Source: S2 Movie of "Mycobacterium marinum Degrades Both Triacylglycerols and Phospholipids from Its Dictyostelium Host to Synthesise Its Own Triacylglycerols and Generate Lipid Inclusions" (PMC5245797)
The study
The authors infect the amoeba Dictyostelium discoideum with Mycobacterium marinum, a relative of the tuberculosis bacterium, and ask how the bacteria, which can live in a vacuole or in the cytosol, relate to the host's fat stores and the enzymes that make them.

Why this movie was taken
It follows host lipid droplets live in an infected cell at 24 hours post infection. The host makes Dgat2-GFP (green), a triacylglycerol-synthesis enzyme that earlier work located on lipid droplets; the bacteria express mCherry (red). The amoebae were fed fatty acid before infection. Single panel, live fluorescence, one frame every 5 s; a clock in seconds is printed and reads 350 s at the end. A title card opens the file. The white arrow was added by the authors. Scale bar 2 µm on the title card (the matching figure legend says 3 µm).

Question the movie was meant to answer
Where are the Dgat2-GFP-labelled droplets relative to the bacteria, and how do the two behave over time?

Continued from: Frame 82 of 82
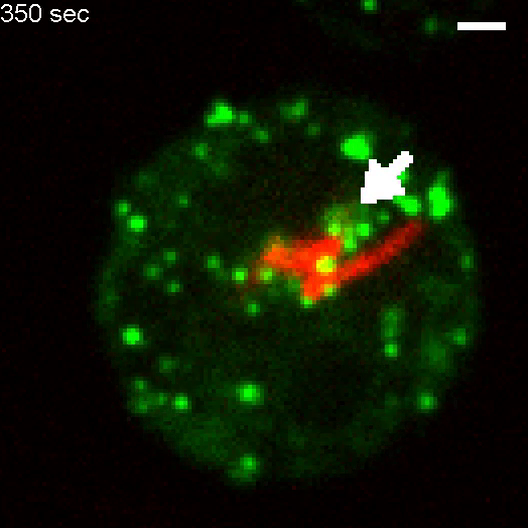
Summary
The infected amoeba keeps many Dgat2-GFP droplets, probably holding triacylglycerol made from the fed fatty acid, and part of this store sits on its mycobacteria. At 0 s droplets already touch the central bacterial group. The free pool rearranges within 5–10 s, probably by motors or flow, while a droplet over the middle stays to 350 s and a small one at the lower corner from about 50 s. The broad lower-edge contact lasts until about 245 s, then shrinks to small spots by 275 s, through release or tilting out of focus. Droplets along the exposed rod's flanks persist for most of the movie, but their outer members come and go: the outer flank loosens by 195 s, thickens by 215 s and resolves into separate droplets by 350 s. Most arrivals prove brief, including one at the rod's tip at 145 s. When the group tilts or pivots (about 10–25 s and 280–300 s), its core droplets shift with it. The long arm in focus at 0–15 s, probably the same rod that returns by 315 s, is almost bare both times. The amoeba therefore seems to hold a few droplets firmly and others loosely.

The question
Some droplets lie directly against the bacteria, along the exposed rod, at the lower edge and over the middle; most lie elsewhere. The droplet pattern within 0.5 µm of the bacteria (taking the scale bar as 2 µm) changes far less than elsewhere: after 30 s its correlation with itself is about 0.6, against 0.3 for cytoplasm 0.7–1.6 µm away and 0.2 farther off. This argues against simply quiet cytoplasm around the group. The movie answers position and behaviour partly. Frames 12–17 and 67–72 show joint movement, frames 25, 41, 65 and 82 show persistence, and frames 43 and 51 show separation. Attachment is the best reading, but movements are small, many droplets leave focus, and confinement or shared flow could contribute. One focal plane of one cell cannot show whether the middle droplet lies on, above or inside the bacterial compartment. No frame shows lipid transfer. In the paper's companion movie at 42 h, one bacterium carries Dgat2-GFP along its length; no rod here gains such a lasting coat.

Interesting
1. Bacteria differ in droplet binding. One rod has almost no droplets along its length at 10 s and again at 315–350 s, while its neighbour carried many. Its vacuole membrane, or its surface, may differ. The difference is fairly clear, its cause a guess. In the same amoeba, droplets contact Legionella vacuoles closely, helped by the host membrane protein Sey1 (PMC10259473), so a host membrane tether is plausible. A vacuole-membrane marker in 3D, and a mutant unable to damage the vacuole, would test it.

2. Droplets stick together without visible fusion. Clusters form and disperse, and the outer-flank wedge resolves into separate droplets. Weak droplet-to-droplet tethers could build the coat's outer layer. Reversible clustering is likely, tethering uncertain. Faster 3D imaging with a neutral-lipid dye and photoactivated droplets could track individuals; removing droplet-coat proteins could test the tether.

3. The bacterial group tilts while the cell outline drifts by less than 1 µm. At 130 s the middle droplet fades as the corner droplet flares, and the lower arm leaves and re-enters focus, swung by about 40°. Host motors or flow may turn the group, perhaps bringing new surfaces to droplets. Tilting is likely, its driver unknown; a round Dgat2-GFP-free body becomes distinct from about 245 s, so wider movement of cell contents, or of focus, may contribute. Disrupting microtubules or actin separately while tracking bacteria and droplets in 3D would test this.

